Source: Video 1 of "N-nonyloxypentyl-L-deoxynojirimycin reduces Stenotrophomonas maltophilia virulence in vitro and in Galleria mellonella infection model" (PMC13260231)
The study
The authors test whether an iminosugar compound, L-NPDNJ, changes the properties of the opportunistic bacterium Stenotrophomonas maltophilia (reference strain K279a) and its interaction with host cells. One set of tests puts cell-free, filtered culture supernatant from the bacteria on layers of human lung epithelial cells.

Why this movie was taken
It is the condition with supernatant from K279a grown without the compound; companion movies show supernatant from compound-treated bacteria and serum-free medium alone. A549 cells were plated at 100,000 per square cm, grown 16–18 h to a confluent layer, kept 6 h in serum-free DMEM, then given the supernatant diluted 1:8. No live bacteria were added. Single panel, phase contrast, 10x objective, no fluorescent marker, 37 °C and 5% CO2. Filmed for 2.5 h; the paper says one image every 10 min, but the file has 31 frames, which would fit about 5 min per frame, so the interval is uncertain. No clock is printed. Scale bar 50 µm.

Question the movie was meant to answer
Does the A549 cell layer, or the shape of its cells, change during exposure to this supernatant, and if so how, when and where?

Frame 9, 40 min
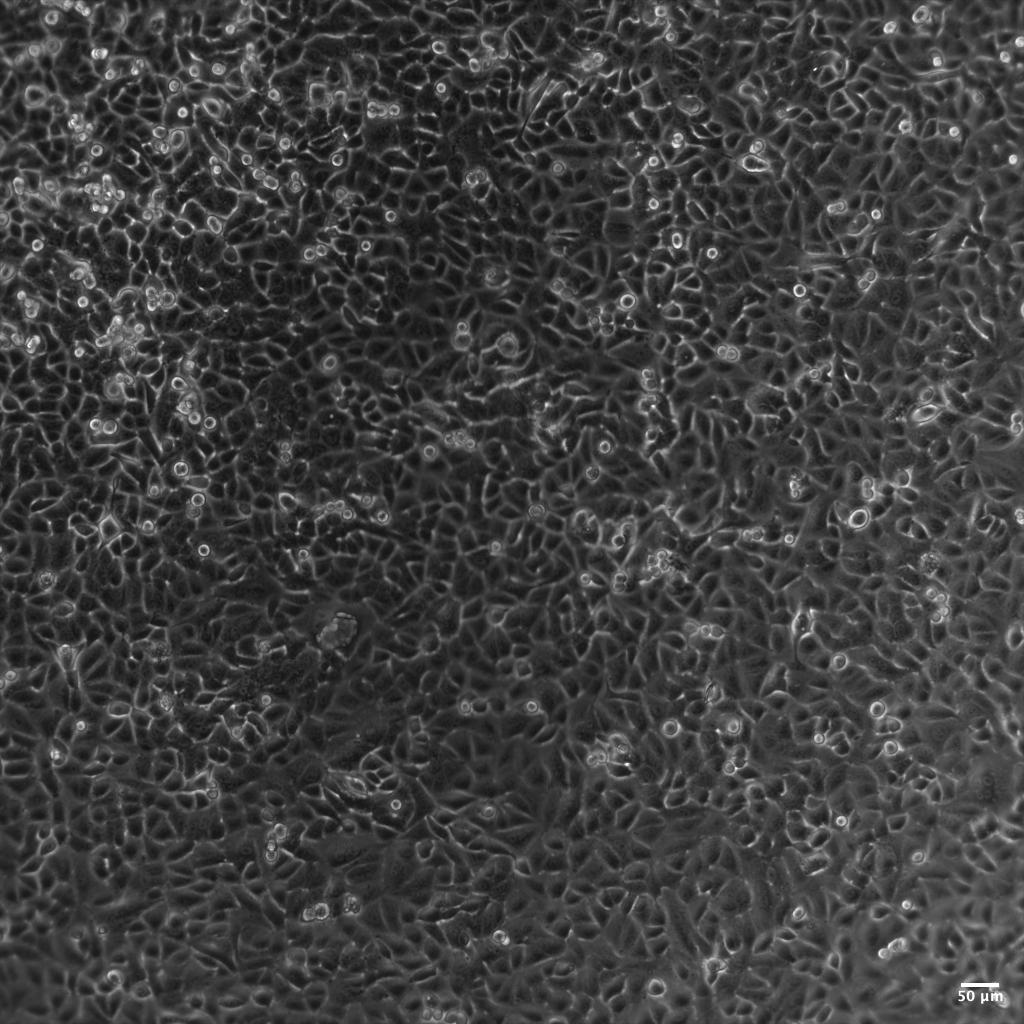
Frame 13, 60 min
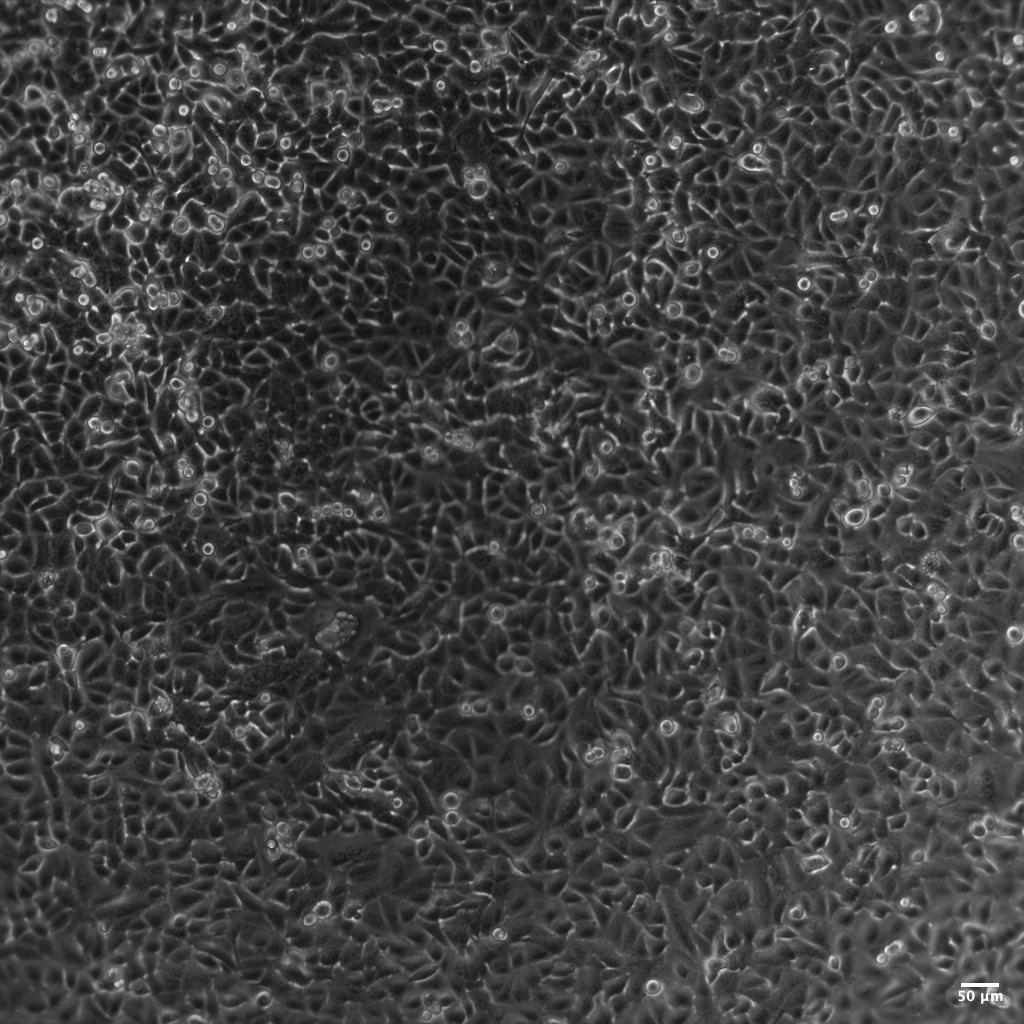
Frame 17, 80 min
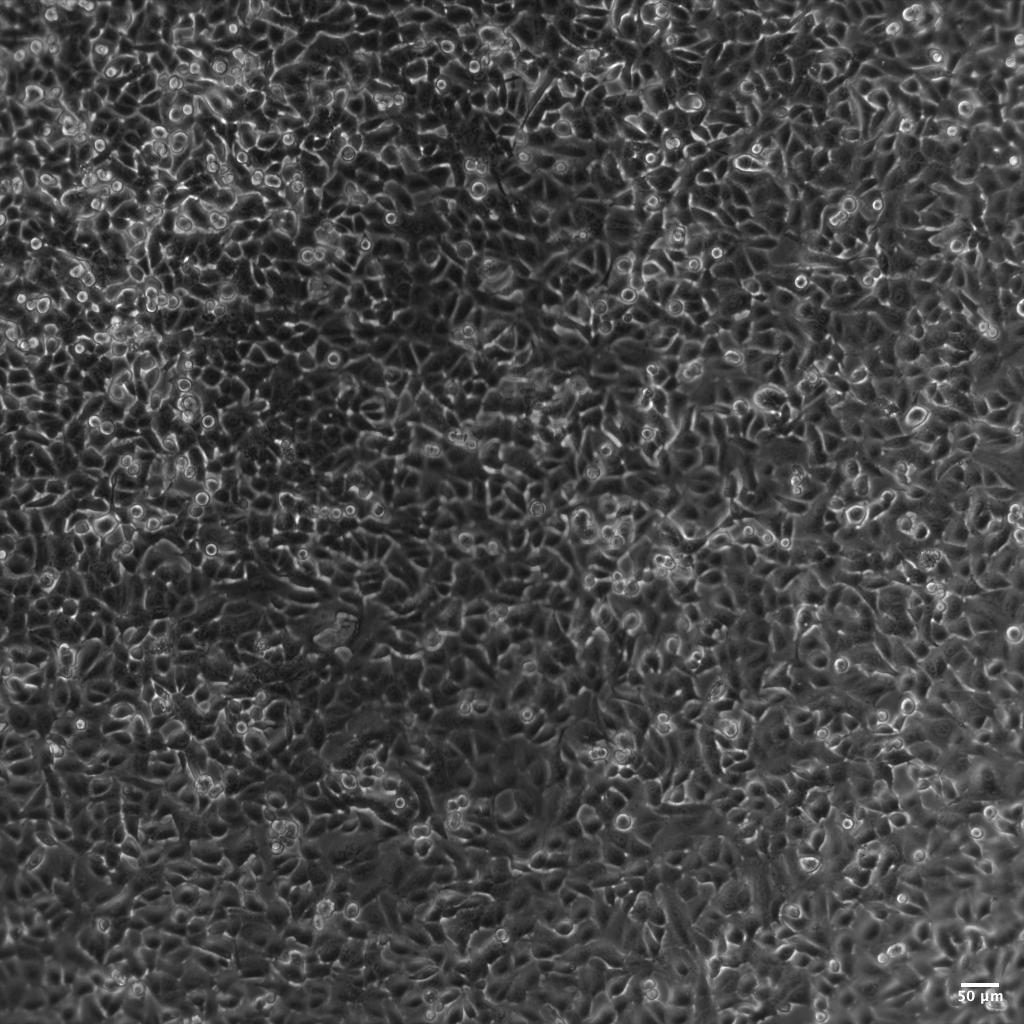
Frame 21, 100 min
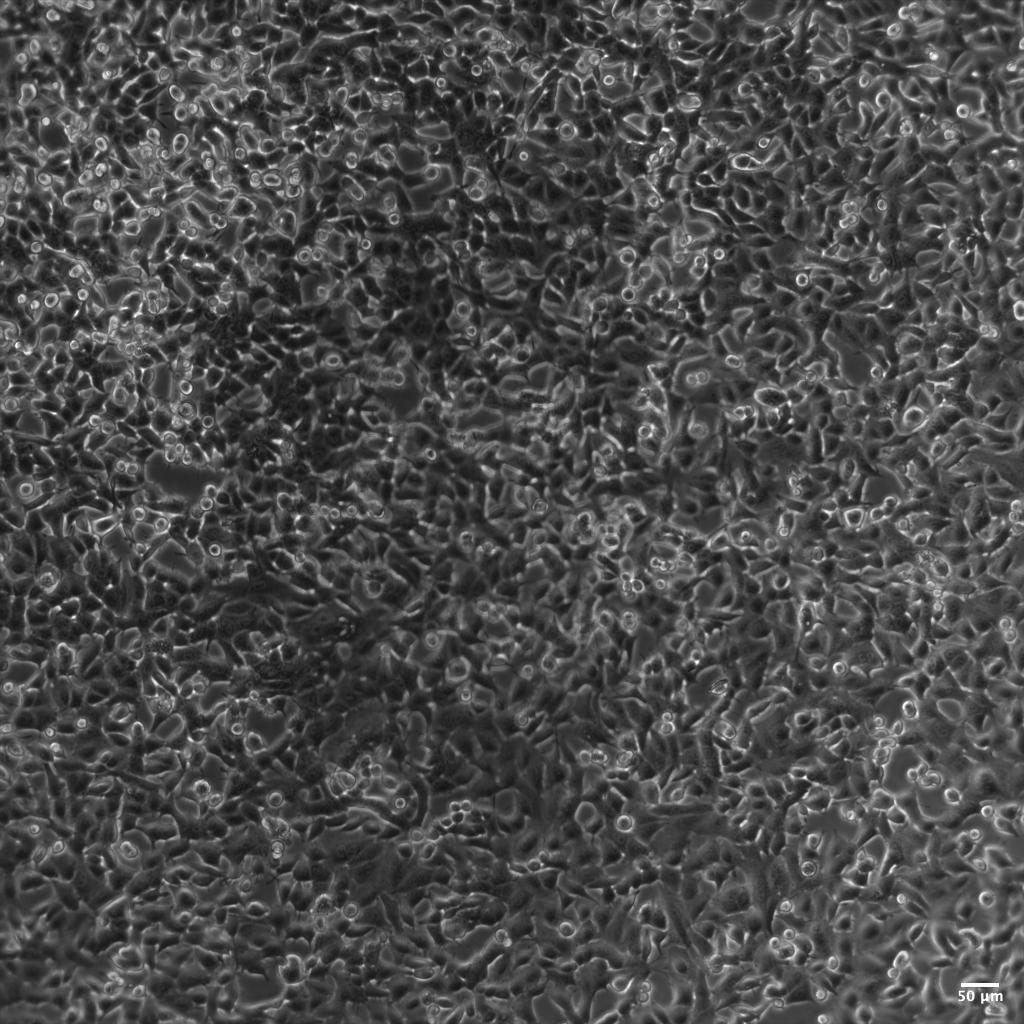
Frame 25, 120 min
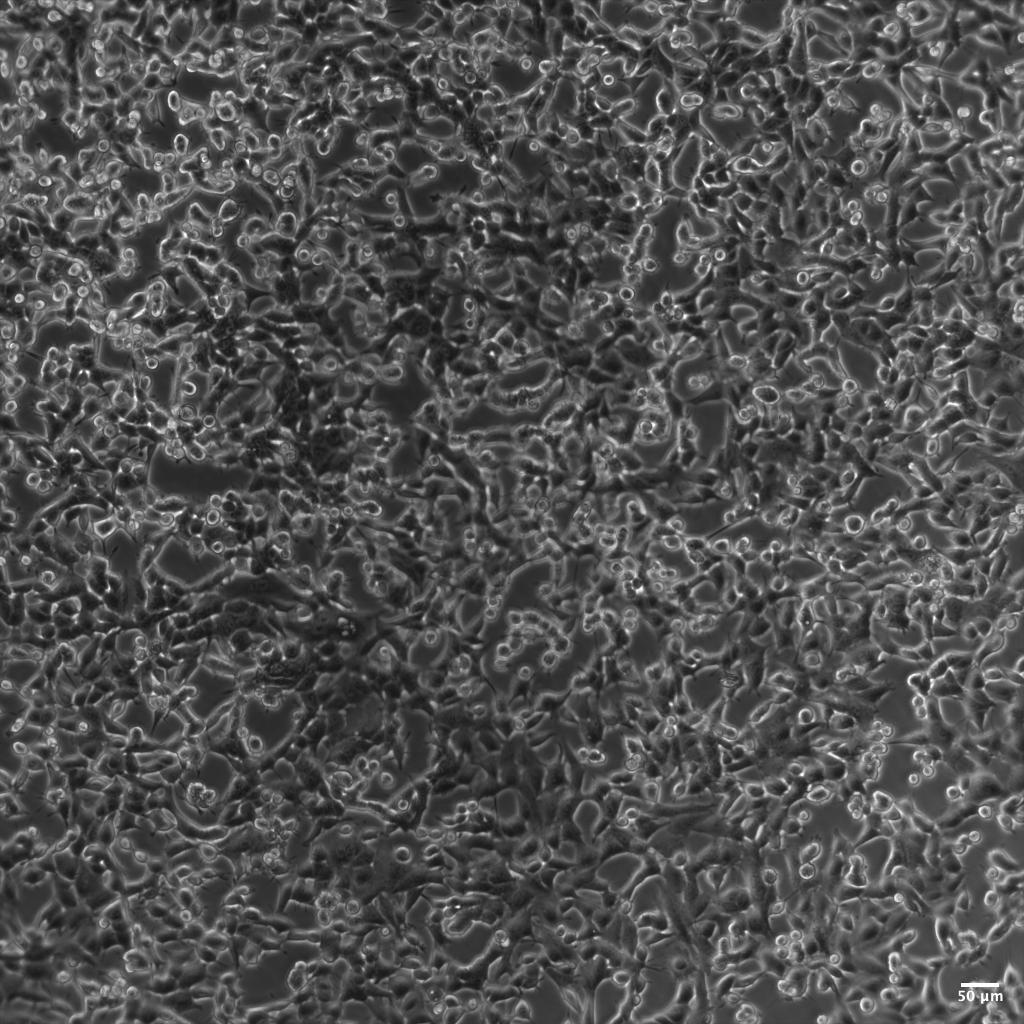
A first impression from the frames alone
A long silent lag, field-wide border thickening, then many separate ruptures. The layer keeps its polygonal form to about 40 min, borders then thicken everywhere with no leading region, and gaps become numerous only at about 85-100 min. Nearly simultaneous onset over the whole field fits a dissolved factor whose effect accumulates to a mechanical threshold. My earlier comparison found the same sequence about 30 min later with compound-treated supernatant, as expected if the dose of activity sets the lag. A slow contractile signalling response could also give a lag. This makes lag time a possible quantitative readout of supernatant activity, rather than only the end state.

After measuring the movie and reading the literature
Drug-treated supernatant delays the start of collapse
Bacterial culture fluid makes a lung-cell layer grow restless early, change across the whole field and tear into separate holes late; in the one film with fluid from drug-treated bacteria the same change starts about half an hour later, so that layer is already changing when the paper scores it as intact.

Not tested, first: no dilutions, inhibitors, replicate movies or known time of addition exist here, so cause and dose-dependence stay inferred. Everything rests on one field per condition.

The layer does look intact for long and then tears apart all over. The first reader had the order of events and the lack of a front right. Silence, thickening and gap timing need correcting.

Motion is the earliest sign. With untreated supernatant it is 0.28-0.33 px/frame at frames 7-10 against 0.21 in medium alone; 29 of 36 tiles are above the control range then, against 2 of 36 with treated supernatant. Earlier frames are ambiguous. So the apparently quiet lag hides restlessness from about 30 min at 5 min per frame. Brightening follows in all 81 tiles between frames 11 and 18, with weak patchiness but no gradient. Borders thicken by only 4-5%. Some gaps show by frames 18-21, but most of the 70 tracked ones open at frames 24-27, without detectable clustering in time. This suits a dissolved agent acting everywhere.

Video 2 repeats the sequence about 25-40 min later; Video 3 lacks it. Does treatment delay the start, or slow everything? Motion says delay: slope 0.96-1.07 in 12 of 12 analysis settings, with a simulated stretch correctly told apart. Other measures say some slowing: brightness slope 1.18-1.32 in 6 of 6 settings, decorrelation 1.16 in 2 of 2, and a doubled spread of onset times. Only the later start is secure, and a difference between two wells could still produce it. The reader's rule, lag inverse to dose, is neither shown nor excluded.

Protease-driven loss of attachment is the likeliest cause: K279a supernatant rounds and detaches other lung cells and PMSF blocks it (the nearest known work). Partial adhesion loss can trigger actomyosin-driven rounding, and trypsin retraction is sigmoidal, so a lag is unsurprising. Treated supernatant reportedly had no skim-milk halo but still acts on cells; residual undetected protease or another factor would explain that.

The paper plots only the 150-min cell-free area and describes the treated layer as close to control. Figure 6F and Video 2's last frame show retracted cells and many small gaps; whether it would go on to collapse is inference.

Decisive test: replicated dilutions filmed from addition, with PMSF and a myosin inhibitor, asking whether the motion curve shifts or stretches.

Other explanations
Not mutually exclusive; probabilities are judgements.
1. A protective reserve (antiprotease, redundant adhesions) is used up first, then the cells' contractility sets the pace. About 20%. For: the motion curves. Against: brightness, decorrelation and wider onset spread in Video 2.
2. Plain lower dose that slows everything (stretch). About 35%. For: brightness. Against: motion slope near 1, unless supernatant was on the cells long before frame 1.
3. Contractile signalling, without proteolysis of attachment. About 15%. Fits early motion; PMSF result does not exclude protease-activated receptors.
4. Non-protease toxin. About 10%. Phospholipase and haemolysin genes fall too; absent halo but persisting effect is compatible.
5. Well differences (density, time from addition to frame 1) behind the Video 1-Video 2 delay. About 20%, n=1 each. Matching stage jitter (Video 1-2 x r=0.87; Video 1-3 y r=0.93) suggests one shared run, but the other axes match less (0.44, 0.50), and it does not fix addition times.
6. Residual L-NPDNJ acting on A549 cells: possible, untested.
7. Focus, drift or medium change: rejected as cause of the main sequence, since 1/1 medium-only movie is flat; early settling does affect frames 1-4.

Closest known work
NEAREST: PMC7053507 (opened). K279a supernatant causes rounding, condensation and detachment of CFBE41o- cells at 16 h, blocked by PMSF; TEER falls with time. Same agent and outcome. Differs: other cell type, hours, no movie of onset. Left as new: early motion before visible change, the scattered late gaps, and the later start with treated supernatant.
- PMC13260231 (source, opened): same movies, end point only.
- PMC4157833 (opened): trypsin de-adhesion is sigmoidal, contractility-dependent and, as it cites, faster with more trypsin. Same shape; single fibroblasts, seconds.
- PMC10165398 (opened): partial adhesion loss triggers actomyosin-driven rounding; HeLa, Accutase.
- PMC3953407 (opened): Pseudomonas LasB secretome opens endothelial gaps.
- PMC6789491, PMC12181431 (opened): the proteases; no A549 timing in the passages found.
Not found by search, so unchecked: DuMont and colleagues' original A549 papers.

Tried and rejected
- My own clean 'pure delay' reading: narrowed, because brightness (6/6 settings slope above 1), decorrelation (2/2) and onset spread point to some slowing.
- Strict low-texture gap mask: under-detects (5.8% at frame 31); the gradient mask has a 1-2% floor in every movie and still reads below the paper's 18%.
- Unregistered frame-to-first correlation: drift-dominated.
- Autocorrelation width: noisy, not used.
- Gap back-tracking in Video 2: 35 regions, several false from frame 1, not used.
- First robustness run gave no output; rerun, where the automatic onset rule gave frame 4-5 because of early settling and was not used.
- The frame interval could not be fixed from pixels.

